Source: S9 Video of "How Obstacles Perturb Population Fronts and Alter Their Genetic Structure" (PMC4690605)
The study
The authors use bacteriophage T7 on lawns of Escherichia coli as a laboratory model of populations spreading through patchy environments. T7 infects and lyses susceptible cells; patches of resistant cells (waaC deletion, mCherry, red) serve as regions where the phage cannot multiply.

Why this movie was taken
It is the control for a companion movie in which the lawn is a random mixture of susceptible and resistant bacteria. Here the resistant strain was replaced by plain medium, so only susceptible E. coli BW25113 carrying a venus YFP plasmid (yellow) was spotted, as a 5 µl drop of strongly diluted culture, on 2xYT agar with ampicillin. Single cells grew into microcolonies that form the lawn. After about 18 h at 37 °C, T7 was added with a pipette tip dipped in phage stock. Single panel, stereomicroscope, transmitted brightfield with fluorescence, 37 °C, one image every 20 min for 26 h (clock in frame). Scale bar 1000 µm. In this assay loss of yellow signal reports lysis. The paper does not say where on this lawn the phage was placed.

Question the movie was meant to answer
How does the lawn change over time after phage is added when no resistant patches are present, and what shape does any affected region take?

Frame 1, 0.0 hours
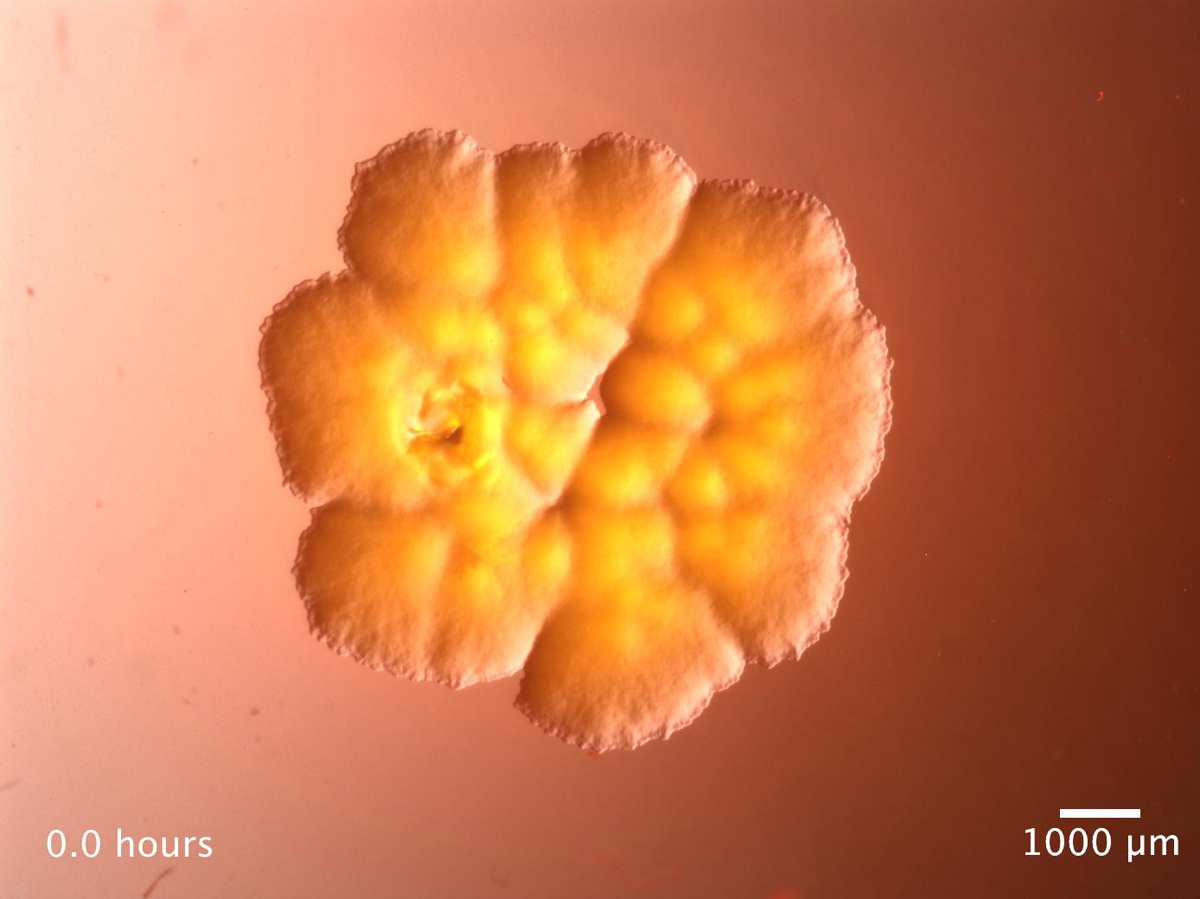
The lawn is a patchwork of susceptible *E. coli* microcolonies, each probably founded by a single cell, that have grown for about 18 h until they collided. Shallow grooves still mark where neighbours met, and one small gap near the middle was never filled. Inner colonies stayed small because neighbours hemmed them in, while peripheral ones fanned outward over free agar into lobes, giving a lawn about 8 mm across. Venus is strongest over the domed interior and weaker toward the rim, most simply because the cell layer is thicker inside, though differences in expression per cell could contribute.

T7 binds lipopolysaccharide on the cell surface, replicates and lyses its host. In well-fed cells at 37 °C this takes well under an hour; the progeny then diffuse to neighbouring cells. Repeated cycles can drive a travelling infection front, and T7 is known to keep enlarging plaques even in lawns whose growth has slowed. The movie tests how such a front moves and what shape it takes without resistant patches.

For now the lawn is essentially intact, with no cleared zone of lost Venus. The torn, cratered surface in one left-hand colony is probably where the pipette tip touched, making it the likely inoculation site, but that mark looks mechanical rather than lytic.

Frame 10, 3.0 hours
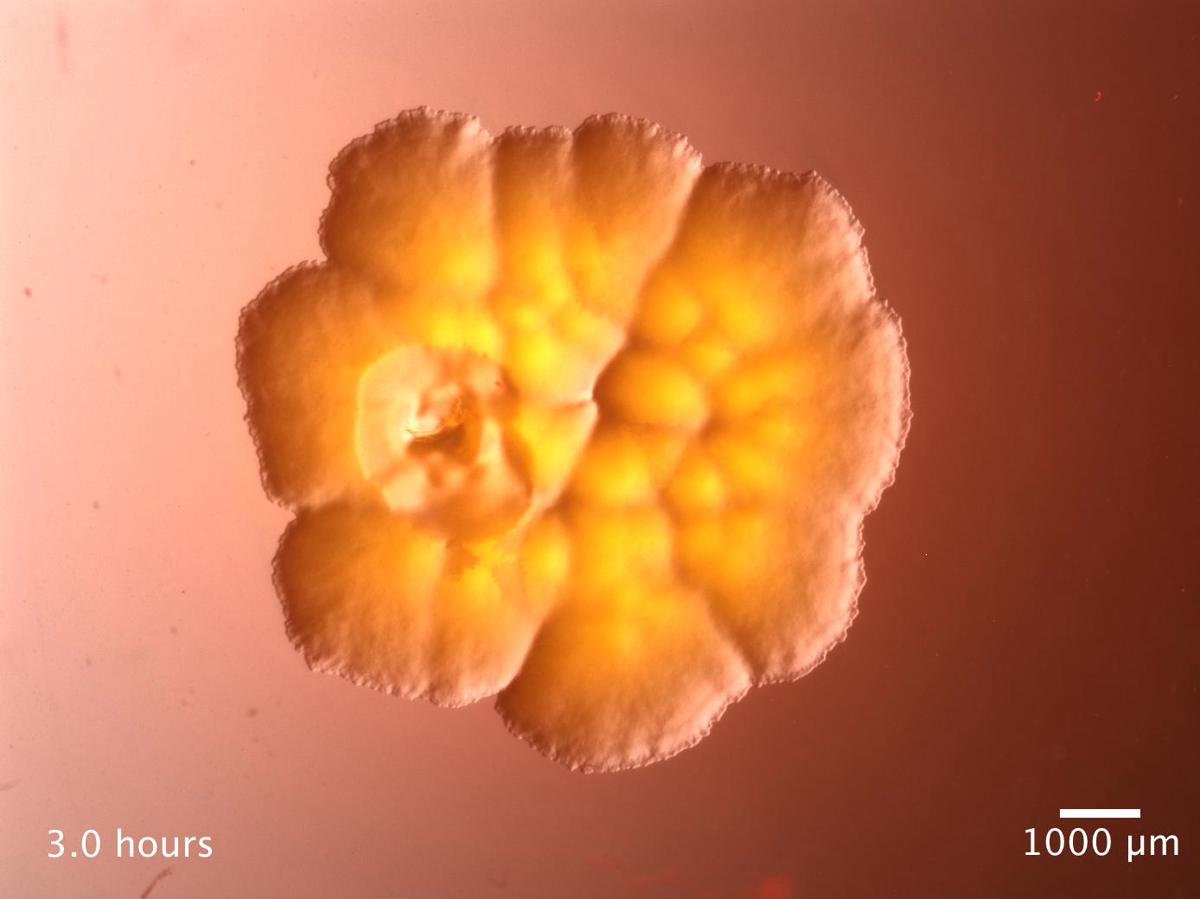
T7 is now lysing the lawn around the torn colony, which strongly supports that mark as the inoculation site. For roughly the first 40 minutes little changed there. By 1 h a faint outline about 1.5 mm across had appeared around the crater, and by 3 h it encloses a sharply bounded, pale plaque just over 2 mm wide that has lost most of its Venus. Such a broad early outline suggests that the wet tip spread phage over many cells, which then burst after about one or two infection cycles. The slower growth since, roughly 0.15 mm/h in radius, fits local spread, with released phage diffusing into and infecting the next cells. Patchy remnants inside are probably debris or unlysed cells.

Uninfected cells are still growing: the outer lobes have advanced about 0.25 mm and the small central gap has closed. The plaque is rounded but uneven, perhaps reflecting the irregular inoculum and varying colony thickness.

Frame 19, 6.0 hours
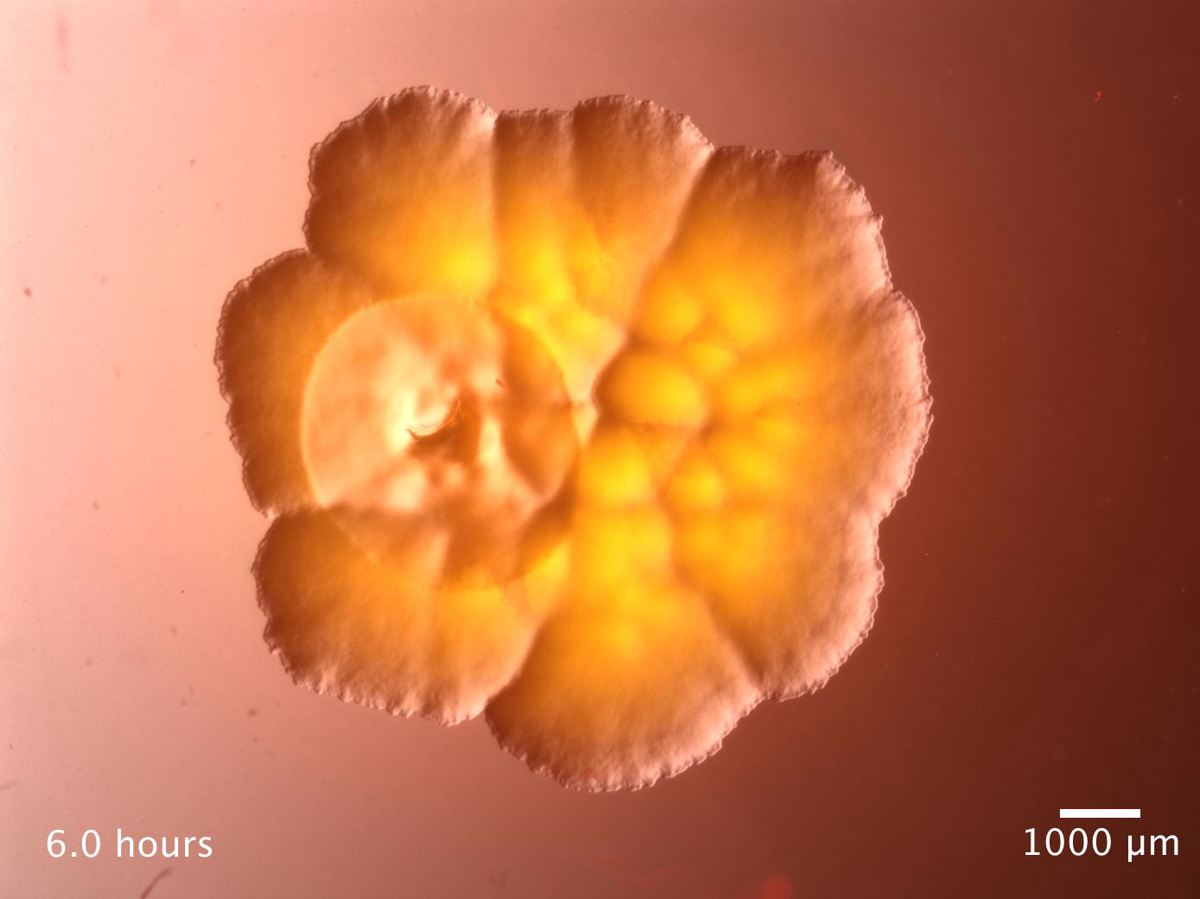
T7 has settled into a self-sustaining infection wave: cells at the plaque edge lyse, and their progeny probably diffuse a short way and infect the next ring of hosts. The front advanced about 0.5-0.7 mm in every direction over these 3 h, a nearly steady 0.2 mm/h or so, and the plaque now spans about 3.5 mm. That steadiness is expected when spread is set by local diffusion and repeated infection cycles rather than by the initial dose.

The plaque has also become almost circular. Similar speeds in all directions make the irregular inoculum matter less and less, and the front now cuts smoothly across grooves into neighbouring colonies, so these boundaries do not visibly hold phage back. Relief and some yellow signal persist inside, probably from lysed debris, released Venus or surviving cells.

Uninfected rim cells still advance, but only about 0.25 mm in 3 h, so the front is closing on the nearest outer edge, now roughly 1 mm away.

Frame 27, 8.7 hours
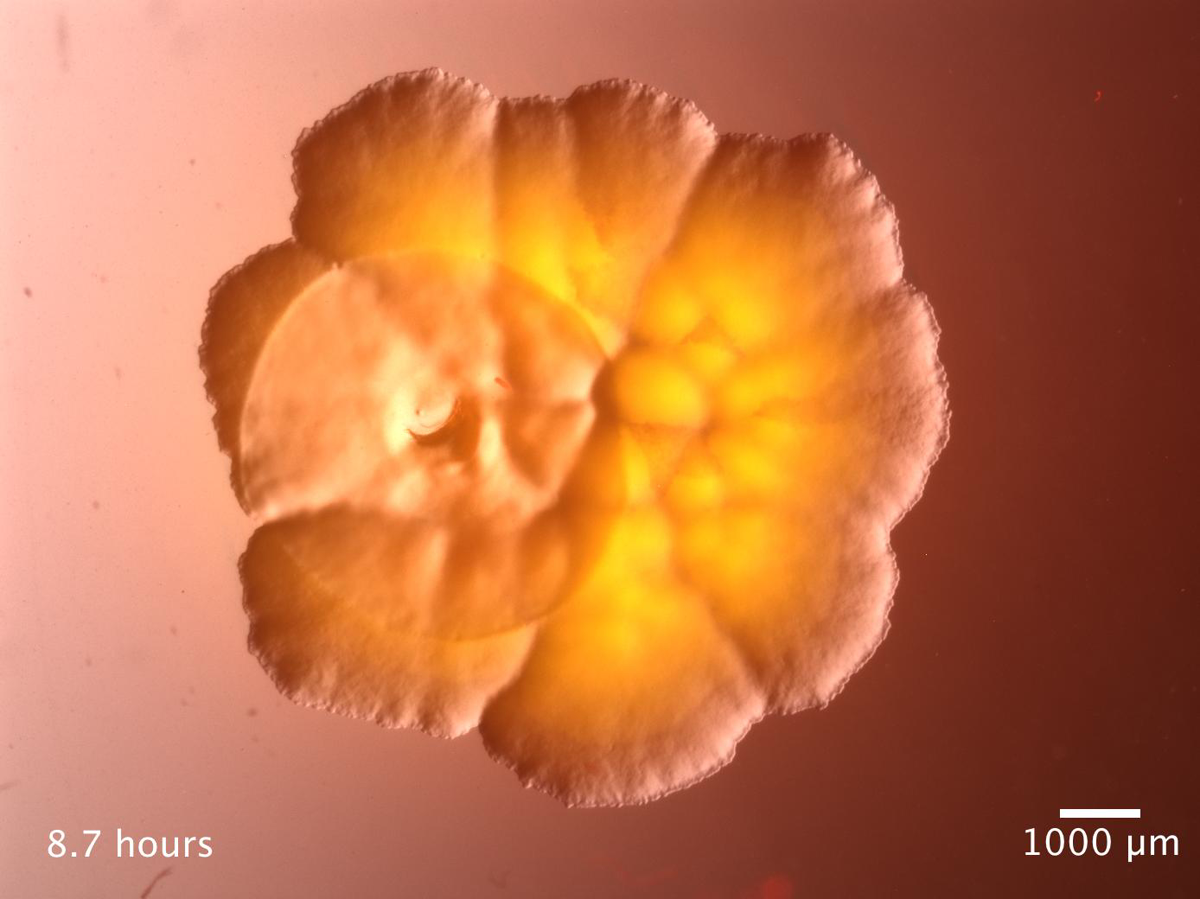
The infection wave is still sustaining itself and has now reached the lawn's outer limit. Lysis has widened the plaque from about 3.5 to 4.9 mm across, so its radius grew by roughly 0.25 mm/h, with no sign of slowing. Toward the nearby outer rim the front moved faster, about 0.3 mm/h against 0.2-0.24 elsewhere, so the nearly uniform speed seen earlier no longer quite holds. Rim cells are probably younger, better fed and in a thinner layer, and T7 bursts faster and yields more progeny in actively growing hosts; the movie cannot separate these factors.

Near the notch between the two left-hand lobes, the front reaches the rim by about 8.3 h, leaving almost no intact cells there. Phage cannot multiply beyond the lawn, so the circle will be cut off on that side. Elsewhere it remains rounded, while inward it now meets the thick, Venus-rich central colonies. Uninfected lobes gained only about 0.2 mm, too slow to outrun the phage.

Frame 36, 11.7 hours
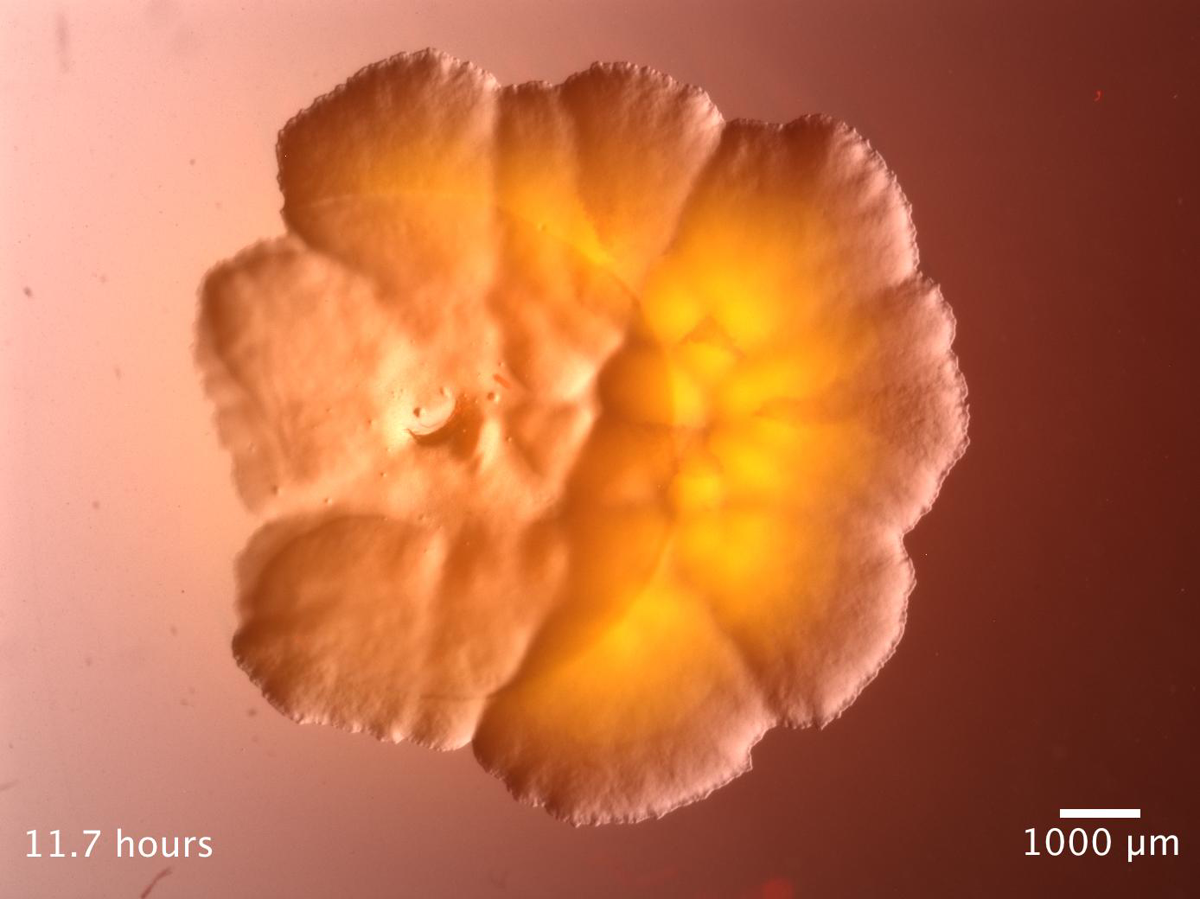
T7 is now eliminating whole rim sectors while the same infection wave pushes inward through the central colonies. In the upper left-hand lobe, a thin crescent of intact cells still stood at 11.0 h, a last fragment at 11.3 h, and none by 11.7 h. The front covered its roughly 0.8 mm width at about 0.35 mm/h, against 0.2-0.25 mm/h elsewhere, which strengthens the case for faster spread in peripheral cells. The lysed lobe has lost its crisp growing edge and stopped expanding, while uninfected lobes gained about 0.25 mm, as expected if its dividing cells are dead.

A slower second change follows lysis. Where the front has reached the rim, the outermost lysed layer thins into a pale, flat band, whose inner border creeps back toward the colony interior. Lysate may be draining or spreading, or residual cells may be lysing late; the movie cannot say which. A few tiny domes have also appeared near the crater and the notch.

Inward, the plaque still has a rounded edge, now about 6.3 mm top to bottom. The front cuts straight across a bright central dome instead of following its border, so local transmission, not colony ancestry, sets the boundary. The advance there is about 0.2 mm/h. Venus drops but persists behind it, probably because thick colonies leave more debris, released protein or unlysed deep cells.

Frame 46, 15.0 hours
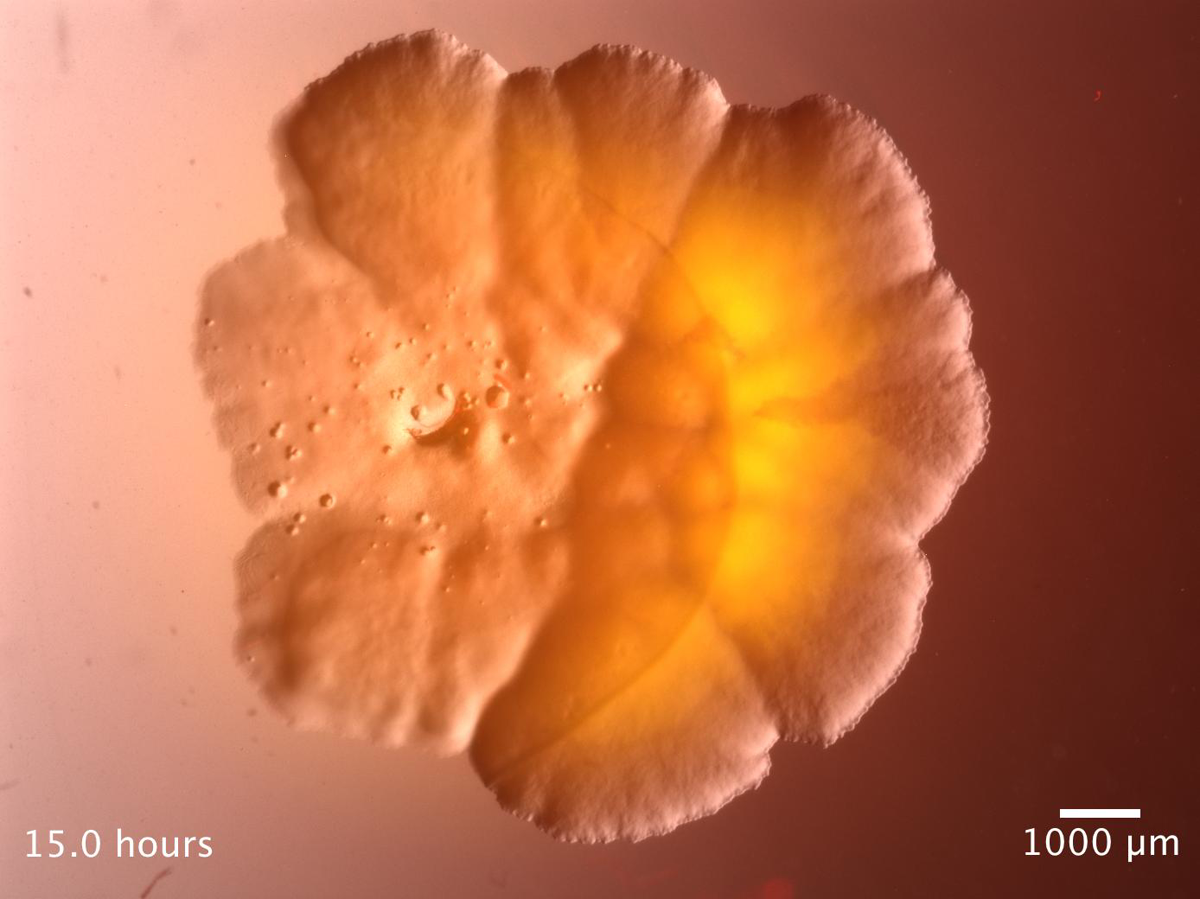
T7 is still spreading as one smooth arc, and a second process is now conspicuous behind it: small domed spots are rising in the oldest lysed area. The few near the crater and notch at 11.7 h have become dozens, and several have enlarged, including a smooth disc beside the crater, now about 0.3 mm wide. They are probably colonies of T7-resistant mutants that survived lysis and grow on leftover nutrients. Altered lipopolysaccharide is a plausible route: waaC mutations swept through E. coli populations selected with T7 [PMC10044975]. Their scarcity and delay of hours after lysis fit rare survivors, though droplets or gas bubbles cannot be excluded yet.

The front advanced about 0.7 mm through the central colonies, still 0.2 mm/h, flattening their bright domes and dimming Venus. The lower left-hand lobe has lost its crisp edge, so lysis there is probably complete. The upper lobe's Venus has faded; along its left flank the front climbed faster, about 0.4 mm/h, leaving a soft, pale band that widens inward, while its top edge remains sharp and advancing. The same thin band fringes the lower left-hand lobe. Uninfected lobes gained about 0.25 mm.

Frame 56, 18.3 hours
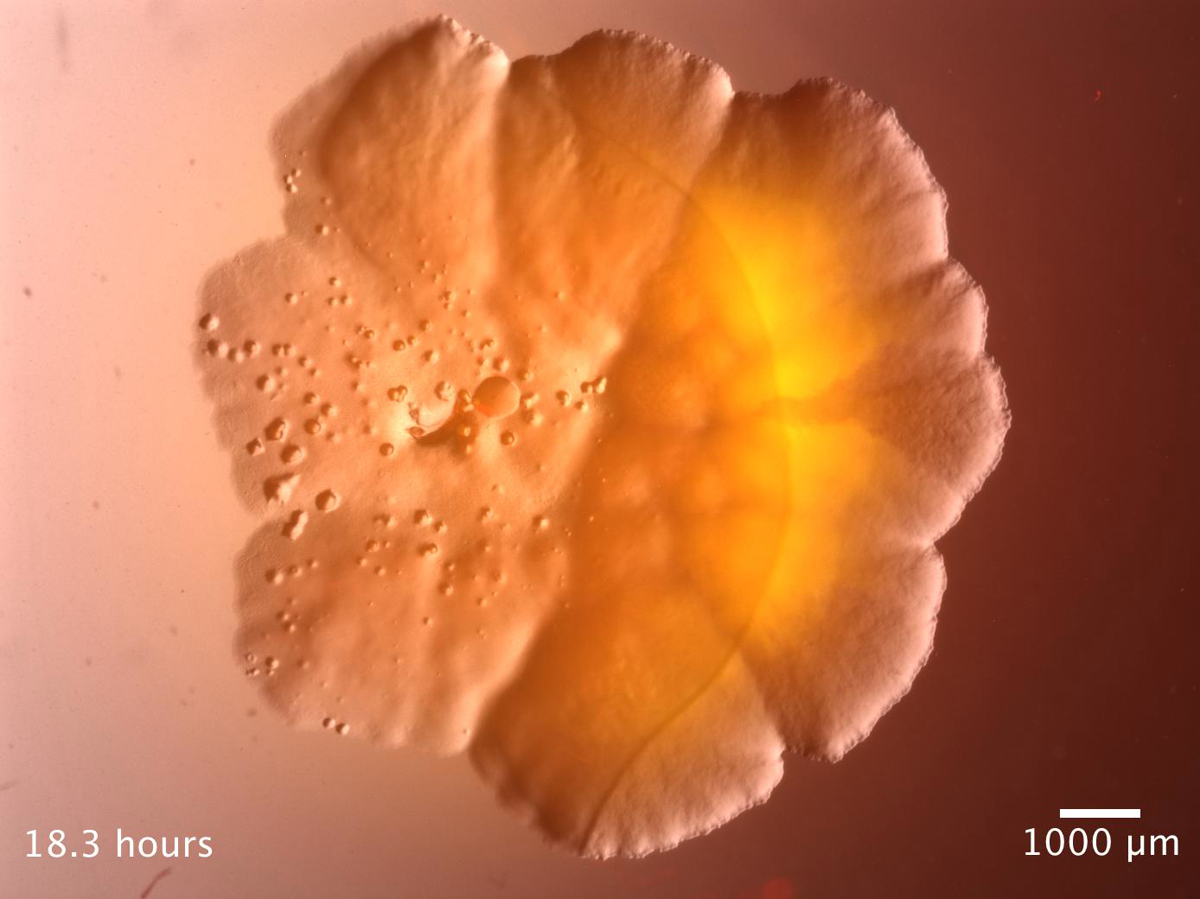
T7 is still consuming the lawn as one connected wave, but the wave is now clearly uneven. Through the thick central colonies it advanced about 0.75 mm (0.2-0.25 mm/h), leaving Venus dimmer behind a sharp arc. In the bottom lobe the arc bends ahead at the rim, moving roughly twice as fast and destroying the crisp growing edge as it passes. This strengthens the earlier idea that peripheral cells transmit phage faster, probably through thinner layers and more active hosts. The upper left-hand lobe keeps a crisp edge only on its inner shoulder, while uninfected lobes still gained 0.2-0.3 mm.

Behind the front, the pale rim band keeps widening at only about 0.1 mm/h; in the upper left-hand lobe it now reaches 0.6 mm or so. New domed spots are rising inside that thinned band and elsewhere in the lower and upper left-hand lobes, while older ones have enlarged in place, some merging into irregular clumps. Fixed positions, growth and lagged appearance favour colonies of resistant survivors over bubbles, though resistance is untested. The smooth disc beside the crater has grown steadily from a tiny dome to about 0.55 mm, which suits a living, perhaps mucoid, colony better than a condensed droplet, without proving it.

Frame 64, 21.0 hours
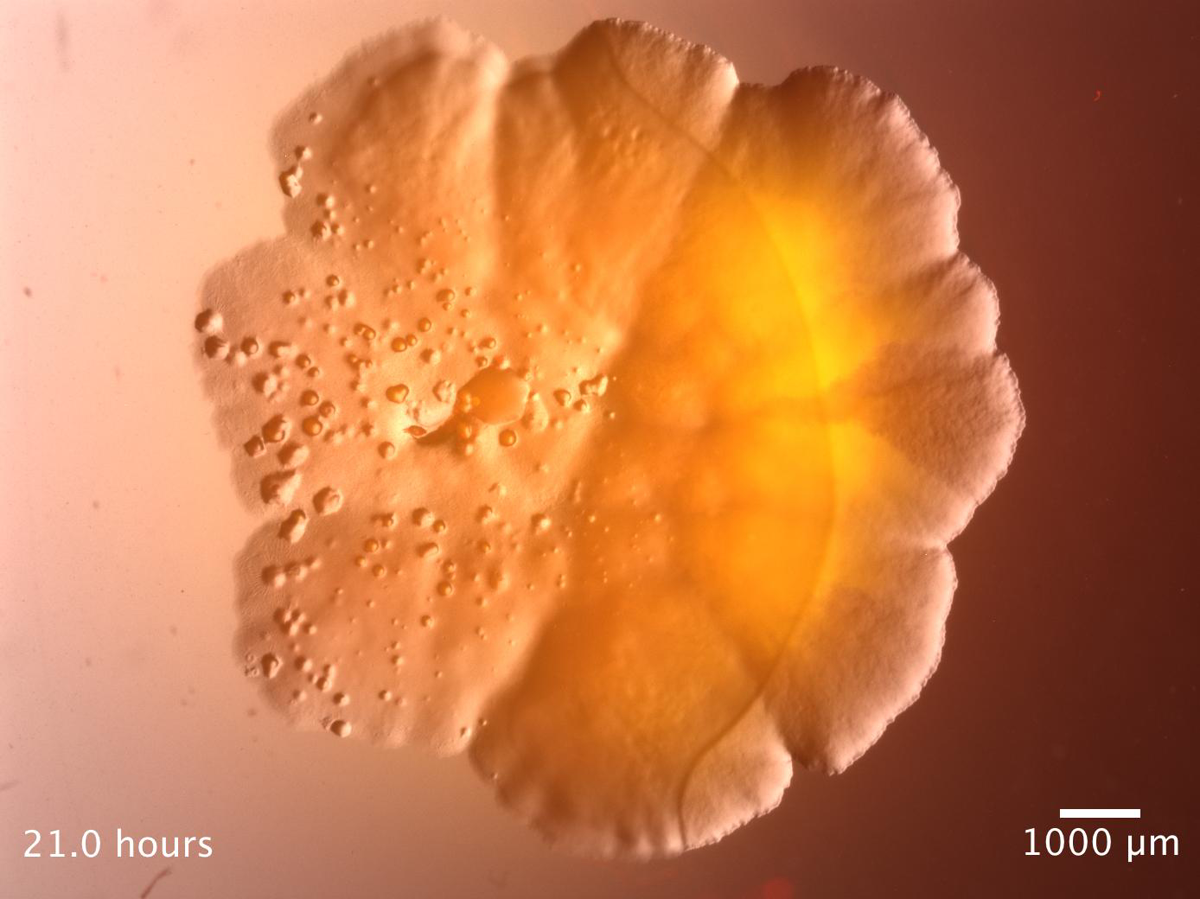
T7 is still killing the lawn as a wave that is fastest at the edges. Through the thick Venus-rich colonies the front advanced about 0.5 mm (still 0.2 mm/h), while along the rim of the bottom lobe it swept about 1.2 mm, more than 0.4 mm/h. The arc therefore now bends sharply ahead there, again pointing to better transmission in peripheral cells. The upper left-hand lobe has lost its last crisp shoulder, so its growing edge is probably gone. Uninfected lobes gained only about 0.2 mm.

The presumed survivors keep multiplying: existing spots thicken, and new ones dot the lysed central colonies, roughly 8-10 h behind the front. A small cluster of bumps in the top lobe is different. It rose within about an hour of the front's passage, too soon for rare survivors to have grown into colonies from single cells, so it is more likely the freshly lysed layer buckling, although a resistant clone already present would also be early. The disc beside the crater has expanded to about 0.8 mm and is reaching the small domes beside it; it looks like a spreading mucoid colony, but shape alone cannot exclude liquid.

